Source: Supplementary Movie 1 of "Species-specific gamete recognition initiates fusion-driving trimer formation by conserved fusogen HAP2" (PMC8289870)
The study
The authors mix plus and minus gametes of the green alga Chlamydomonas, wild type or mutant, and study how the gametes recognise each other and fuse, and how the membrane protein HAP2 on minus gametes behaves. Each gamete has two cilia. Activated gametes carry a thin membrane protrusion, the mating structure, at the apical end between the cilia.

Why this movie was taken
It looks at live cells in a mixture of wild-type minus gametes and fus1 mutant plus gametes, which lack FUS1, a membrane protein of the plus mating structure. It is a single-panel phase-contrast movie taken with a 100x objective, in grey levels, with no fluorescent marker. Plus and minus gametes are not labelled in the frames. The file has 24 frames; the frame interval is not given, and no clock or scale bar is seen in the first and last frames.

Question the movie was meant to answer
How do gametes in this mixture, and in particular their apical ends, behave towards each other over time?

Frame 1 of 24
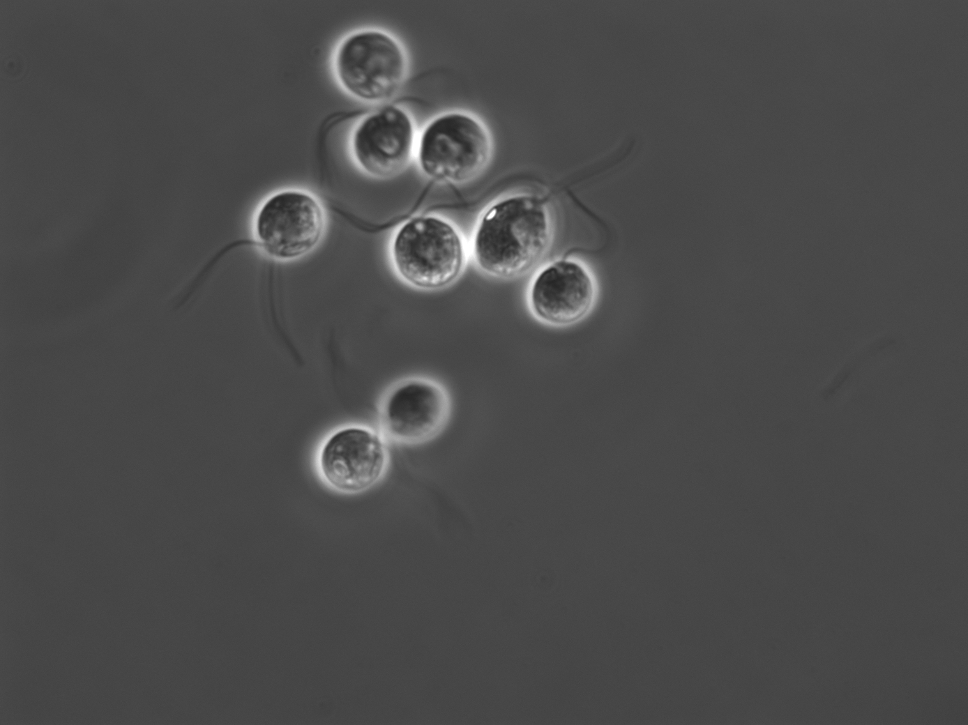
Chlamydomonas gametes find partners with their cilia. From other work, agglutinins on plus and minus cilia stick together, and this contact raises cAMP, which triggers shedding of the cell walls and activation of the mating structures. These apical protrusions must then adhere tip to tip, through FUS1 on the plus side, before HAP2 on the minus side can merge the membranes; a successful pair soon becomes one four-ciliated cell. Here the plus gametes lack FUS1 while the cilia should still adhere, so the mixture asks what apical ends do when cilia bring them together without this adhesion protein.

At the start, the gametes seem to be in the ciliary adhesion stage. Seven of the nine cells form a loose group, and near its centre the cilia of facing cells cross and run alongside each other, most clearly where one cell's two cilia spread from its apex toward the cell below. This probably reflects agglutinin binding, although a single frame cannot separate adhesion from overlap. The gamete at the group's edge trails two apparently free cilia. Each body keeps its own rounded outline, with no clear fused pair; bright halos between neighbours do not prove membrane contact. Mating type and mating structures cannot be distinguished here.

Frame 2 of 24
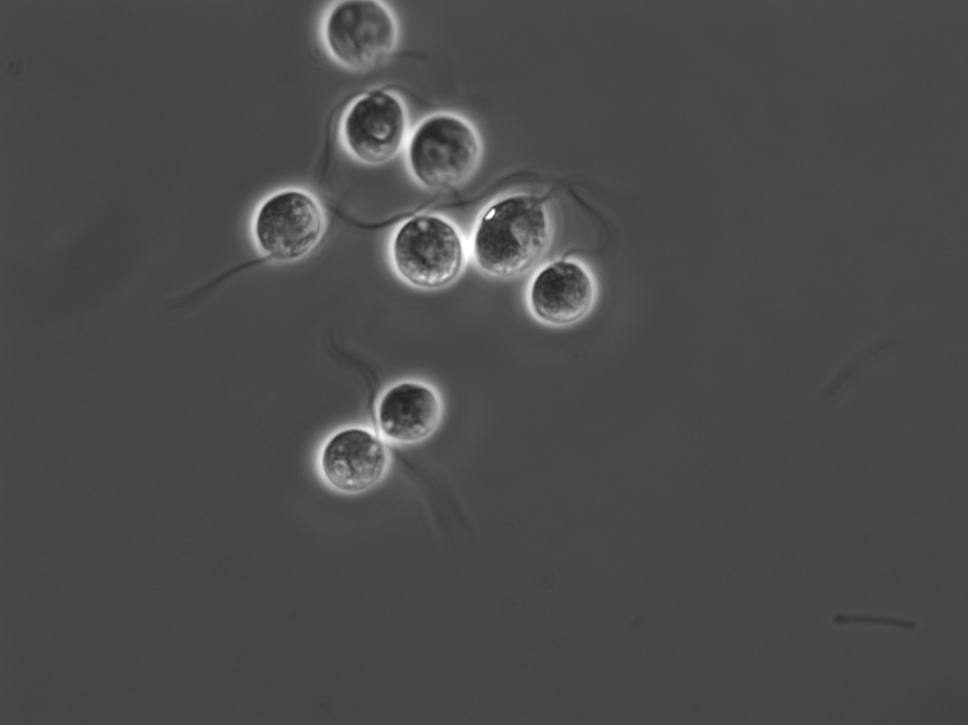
Ciliary contacts hold most of this group together, while the cell bodies stay free to shift. The crossed cilia between the central gametes keep almost the same path, and the lower cells of the group barely move, which favours real adhesion over the chance overlap left open earlier. The outermost gamete, by contrast, moves away from the neighbour it nearly touched, opening a clear gap. That neighbour's cilia arise on the side facing it, so two apical regions may have come close and parted without joining; whether they were opposite mating types is unknown.

The separate pair is now more informative as its second cell comes into focus: cilia run closely side by side from near the contact point, in two opposite directions. This suggests two gametes facing apex to apex with their cilia adhering, yet both bodies remain distinct. Only one of the edge gamete's two free cilia is still in view; the other, which trailed away from the group, has swung out of sight, so it may be moving toward a partner or out of focus. No fusion is visible, but one interval cannot show that it is blocked.

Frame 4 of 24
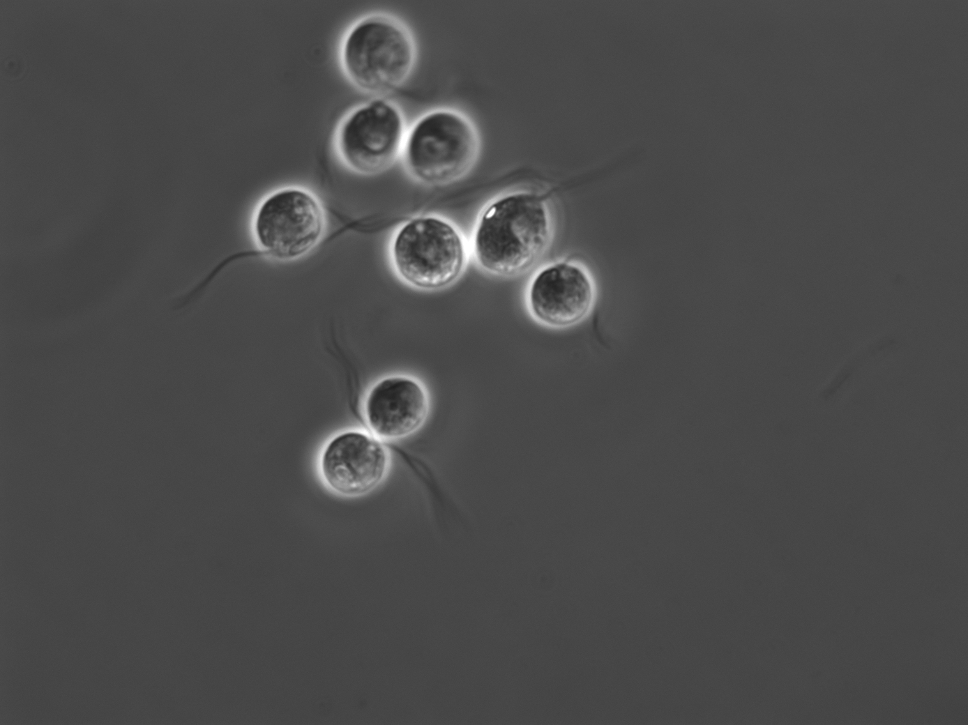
Ciliary adhesion is acting as a flexible tether: it keeps gametes within reach of each other, but their apical ends do not stay locked together. The outermost gamete, which had moved away, swings back until its ciliated side nearly touches the apex of its neighbour. The parting noted earlier was therefore temporary, and cilia probably still link the two. In the separate pair, the upper body tilts out of focus and returns, shifting around the contact point while the cilia stay bundled in the same two directions. Such pivoting fits cells held by their cilia without apical fusion, although a small apical attachment could also allow it.

Contacts are also made and lost. A strand now runs from beneath the edge gamete and crosses the central bundle; it is probably the cilium that was free at the start, so that cell may be joining the shared contact. The cilium arching from the lowest gamete of the group to its larger neighbour's outward cilium has swung down beside its own body, while the neighbour's cilium still points outward. That link either released or was only overlap. All nine bodies remain separate, which is compatible with missing FUS1 adhesion but does not yet demonstrate it.

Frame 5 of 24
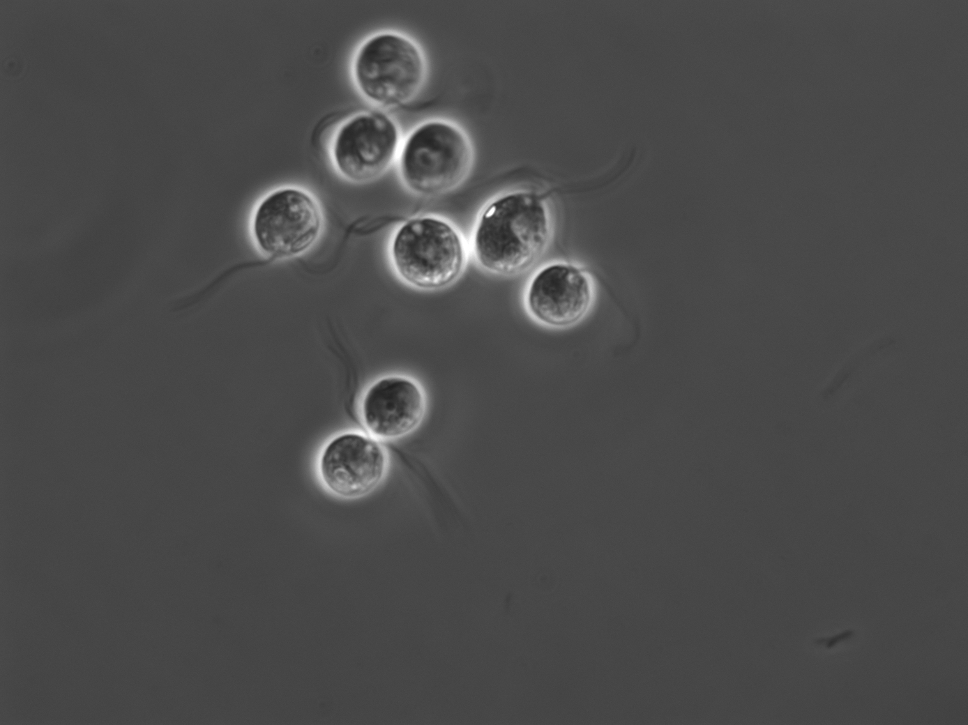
Cilia keep linking these gametes while still bending and swinging, and none of the nine bodies merges. The clearest link joins the leftmost gamete to the central one: a cilium, probably its own and free at the start, curves from the lower side of the body and meets the central cell's cilia in a twisted bundle. It could instead be the far end of the bundle tucked under the cell. The cilium changes shape while both bodies stay almost still, a cell's width apart, so ciliary adhesion here needs no contact between apical ends. The leftmost gamete's other cilium remains free.

The upper three gametes drift together, and the outermost keeps its ciliated side close to its neighbour's apex. Cilia now extend from this meeting point in two opposite directions, one set curling around the neighbour, much like the separate pair. Both pairs probably bring their apices together through their cilia, yet remain distinct.

The lowest gamete sweeps one cilium outward, while a faint strand rises toward its larger neighbour's apex, so the two may stay linked through another cilium.

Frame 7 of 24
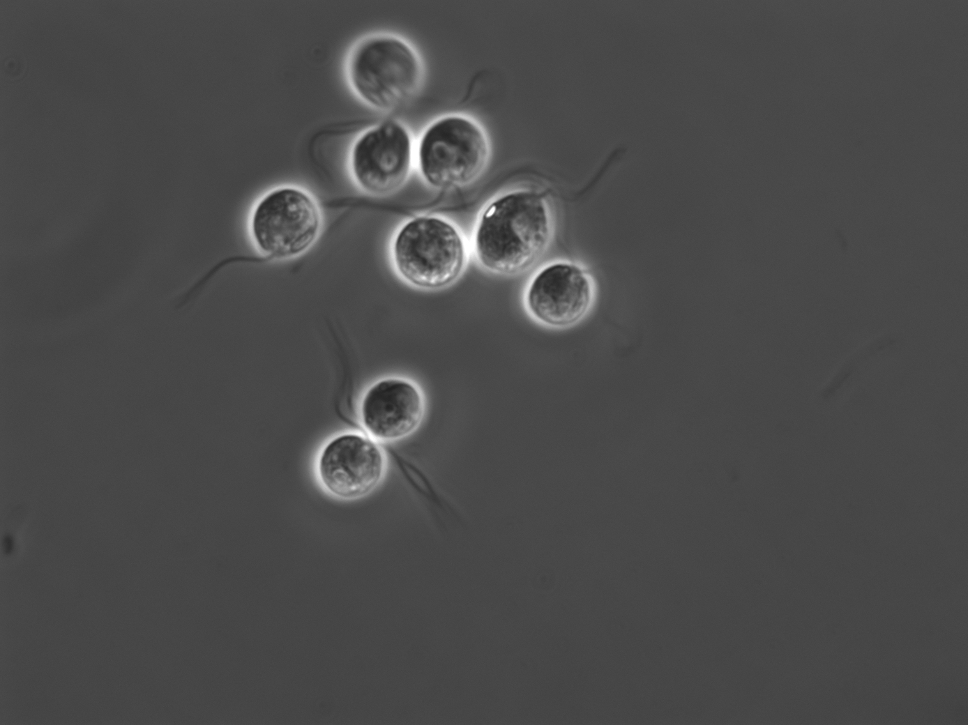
Ciliary adhesion lines up a third pair of apical ends, again without joining them. The inner upper gamete beside the central cell comes into focus with its apex facing the central gamete's ciliated end. Its two cilia spread in opposite directions and run along the central cell's cilia, yet a clear gap remains between the bodies. The twisted bundle I assigned to the central cell therefore probably includes this gamete's cilia as well.

That bundle first meets the leftmost gamete's lower cilium at a junction, then straightens toward that cell while the cilium is still angled up to it. Three cells may thus share one ciliary contact, each cilium probably gripping along its length while it bends.

The outermost gamete tilts out of focus as its neighbour shifts and rotates, but their apices stay opposed. The faint strand between them could be cilia or an apical link. In the separate pair, one bundle opens into a loop, showing at least two cilia, while both bodies remain distinct.

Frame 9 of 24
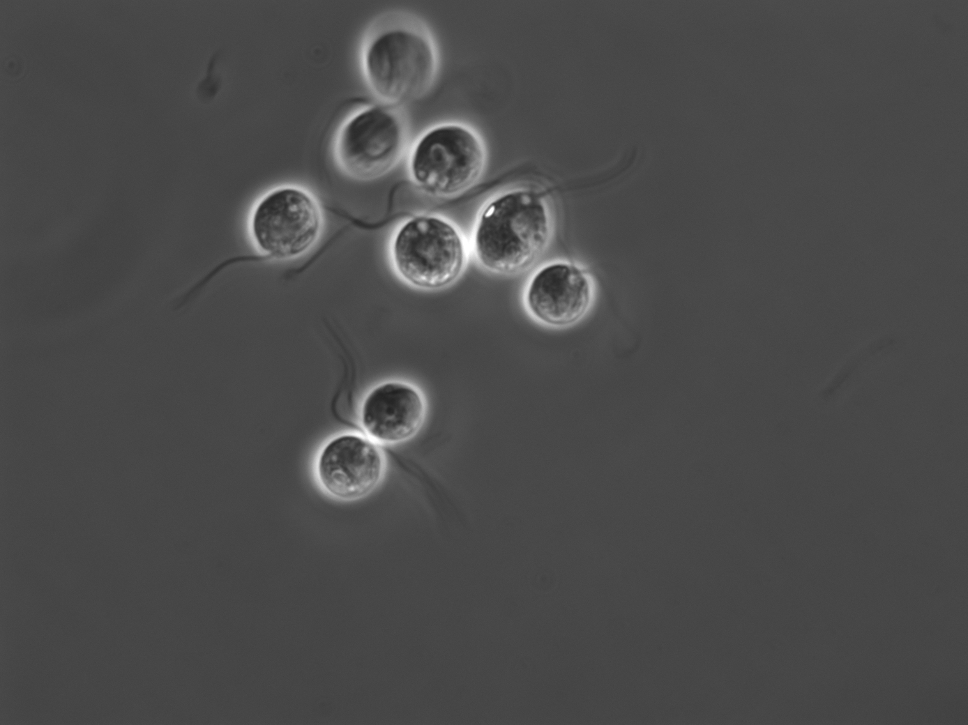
Ciliary adhesion now holds the gametes in a branched network, and their apical ends still stay separate. The inner upper gamete rolls slightly, and the cilium from its ciliated end arches outward before dropping into the same bundle as a cilium from the central gamete, which strengthens the idea of a shared contact. Their facing apices sit close, but a gap remains. Past the junction the bundle forks: one branch reaches the leftmost gamete's near side, away from its visible ciliary base, and the other ends beneath that cell, close to that base. The lower end lies roughly one and a half ciliary lengths or more from the central and inner upper apices, too far for their cilia, so this branch is more likely the leftmost gamete's own cilium meeting the others near its tip.

The outermost gamete and its neighbour tilt and swing around their meeting point, moving together, so their link probably bears load while both bodies remain distinct. Cilia probably provide it, though apical attachment is not excluded. The separate pair barely moves as its ciliary bundles flex.

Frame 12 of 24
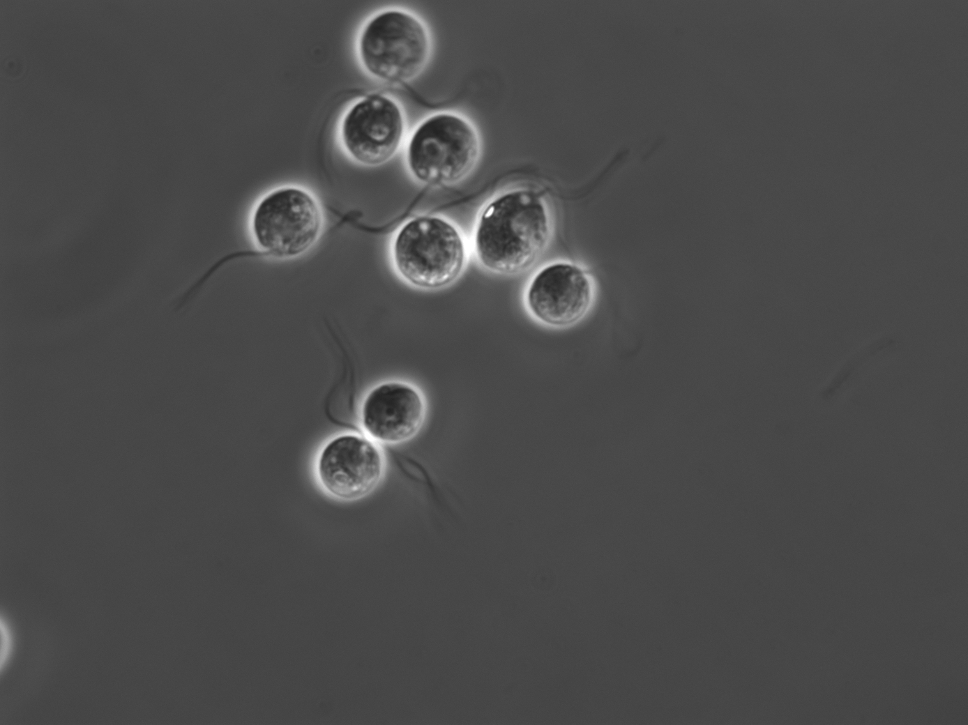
Ciliary adhesion works here as an elastic leash that lets apical ends part and brings them face to face again without locking them. The inner upper gamete first pulls back from the central gamete, its cilium drawn out toward the shared bundle, then swings in close, then parts again by a smaller step, its apex, marked by small clear vacuoles (probably contractile), still facing the central cell's. Its two cilia run into the bundle in opposite directions. A firm apical bond should resist such parting, so here the cilia alone probably hold the cells.

The outermost gamete and its neighbour now lie in focus with a narrow gap between them, and cilia leave it in both directions. This favours cilia as their link, although a thin mating structure could escape detection.

The bundle's lower branch fades from view, and a short hook marks the junction while the leftmost gamete stays still. The hook is probably a ciliary tip; a short strand still joins the junction to that cell's edge, so whether its cilium let go or only left the focal plane is unclear. The separate pair stays unfused, and one of its bundles bows open near the bases while the cilia stay paired farther out.

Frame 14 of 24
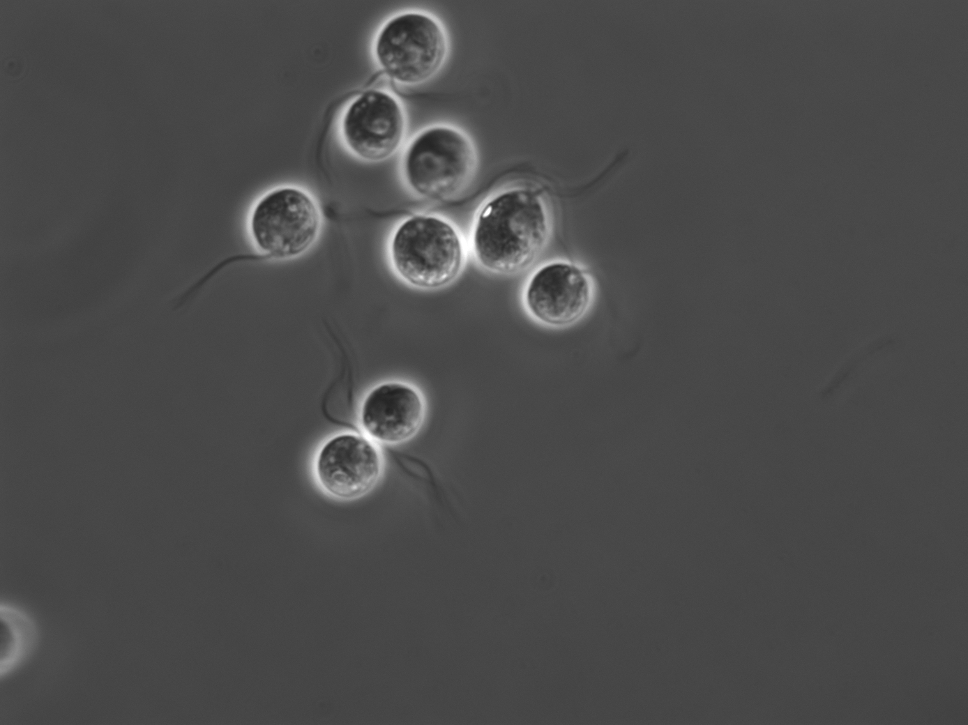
Apical ends again come into close range on their ciliary leash, and again the membranes do not merge. The inner upper gamete first rotates and then settles toward the central gamete, slightly out of focus, as the sagging shared bundle straightens into a shallow line between the two cells. Ciliary bending or sliding may have shortened the link and drawn the body in, although drift along a slack tether would look similar. The gap is now narrow but still crossed by cilia, and both outlines persist.

Beside the leftmost gamete, the bundle's hooked end becomes a dark spot with a faint strand below it, probably a cilium turning through the focal plane. Whether it still grips that cell is unclear.

The outermost gamete tilts out of focus and returns, shifted sideways. Its cilia now appear to straddle its neighbour's apex, one curling around the neighbour and one extending away, with a gap between the bodies, which strengthens the case for a ciliary link. The separate pair remains unfused.

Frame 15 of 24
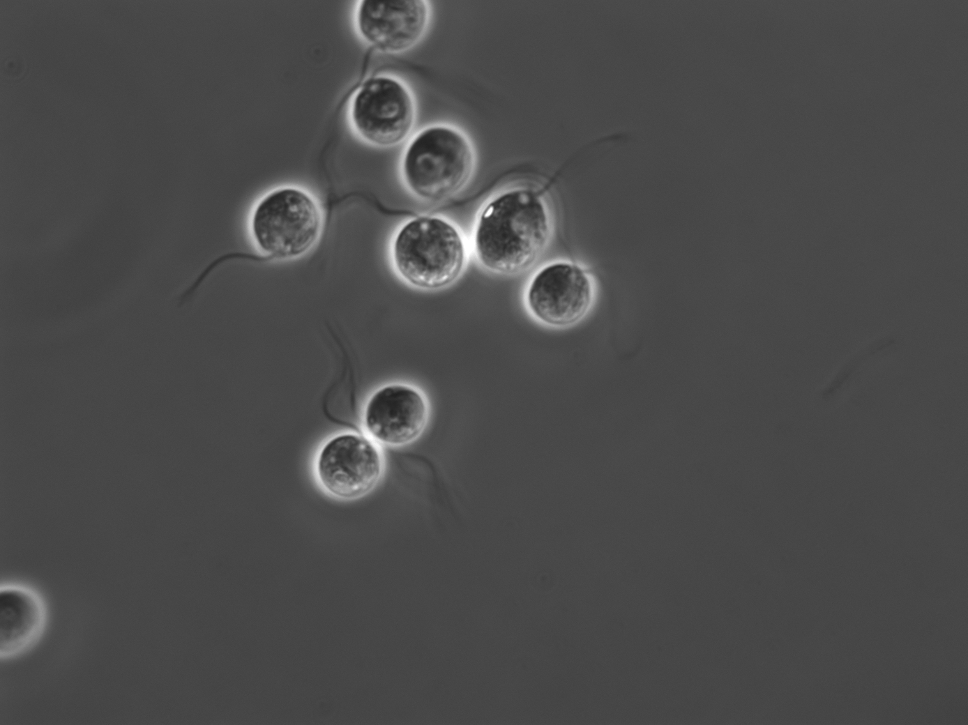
Ciliary adhesion may now connect two pairs that had looked separate. The cilia sweeping down from the apices of the outermost gamete and its neighbour come into line with the dark, hooked end of the bundle shared by the inner upper and central gametes, beside the leftmost gamete. That bundle now arches upward in focus toward them. The meeting point lies about one ciliary length from all these apices, so ciliary tips probably gather there, although a single plane cannot prove that they stick.

The outermost gamete moves off by about half a cell diameter, and its neighbour follows only part of the way while turning slightly. The gap between their bodies widens a little, but cilia still span it. Ciliary links, unlike a firm apical bond, would give in this way, though a thin mating structure could be hidden.

The inner upper gamete returns to focus with its apex close to the central cell's, yet both outlines persist. The larger gamete swings its outward cilium, so it remains motile. The separate pair stays unfused.

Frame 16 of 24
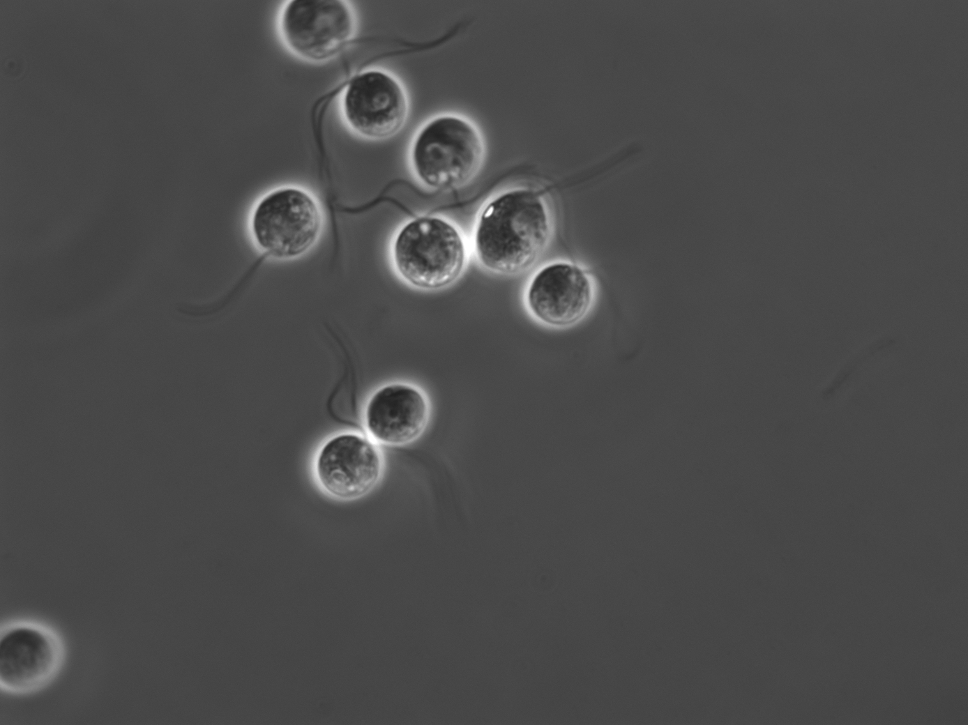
Ciliary adhesion holds apical ends near each other while letting them separate, and this frame shows the arrangement most clearly. The inner upper gamete backs away from the central gamete, and the wider gap exposes the bases of its cilia. One arcs sideways and joins a cilium from the central cell to form the shared bundle; the other drops to meet the central cell's opposite cilium. The cilia thus diverge at their bases and run together farther out, and no strand visibly joins the apices directly. This supports paired ciliary adhesion rather than an apical bond, although a thin mating structure could escape detection.

The outermost gamete swings by about a cell diameter across its neighbour's apex, while that cell shifts only slightly. Two cilia now resolve in each direction from their meeting point, probably one from each cell. The descending pair still meets the shared bundle beside the leftmost gamete despite this movement, which favours adhesion at that crossing. All bodies, including the separate pair, remain unfused.

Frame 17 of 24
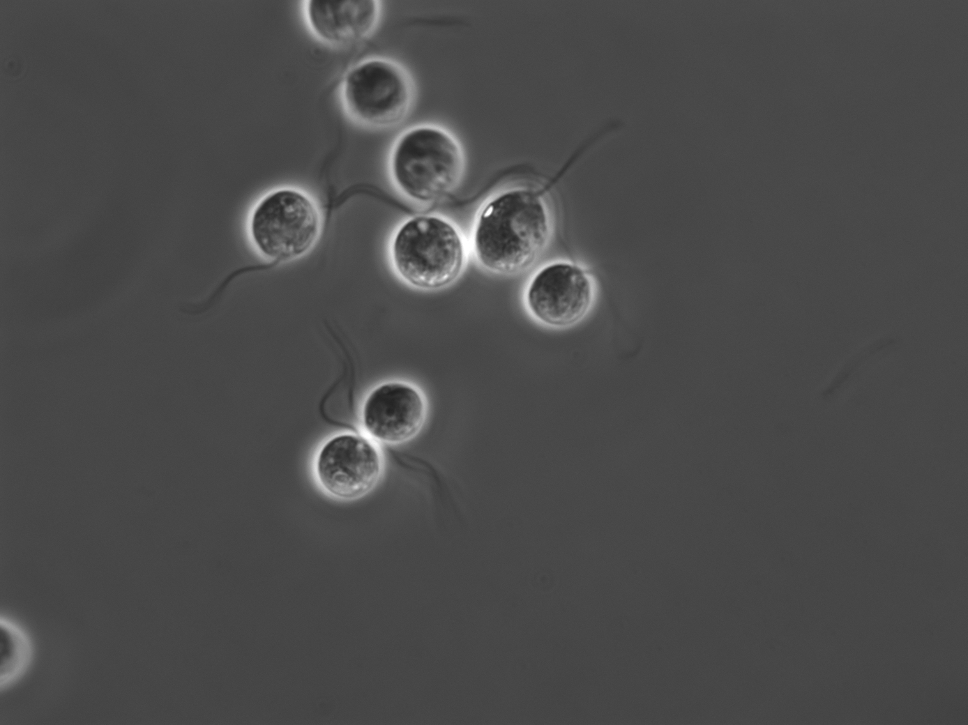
The inner upper gamete swings back over the central gamete, so their cilia again bring the two apices face to face without joining the cells. As the body moves in, roughly halving the gap, the cilia that diverged at their bases in the last frame now run together in a smooth arch on one side and a close bundle on the other. The cilia may be adhering progressively toward their bases and drawing the apices together, although a body drifting inward on slack cilia would also close this angle. Either way, the wide separation just before was reversible, and both outlines persist.

The outermost gamete and its neighbour move away from the group and lose focus. Their descending cilia blur but can still be followed toward the crossing beside the leftmost gamete, so that link probably survives. In the separate pair, the second ciliary bundle sharpens into at least two strands, which supports paired cilia on both sides of its unfused contact.

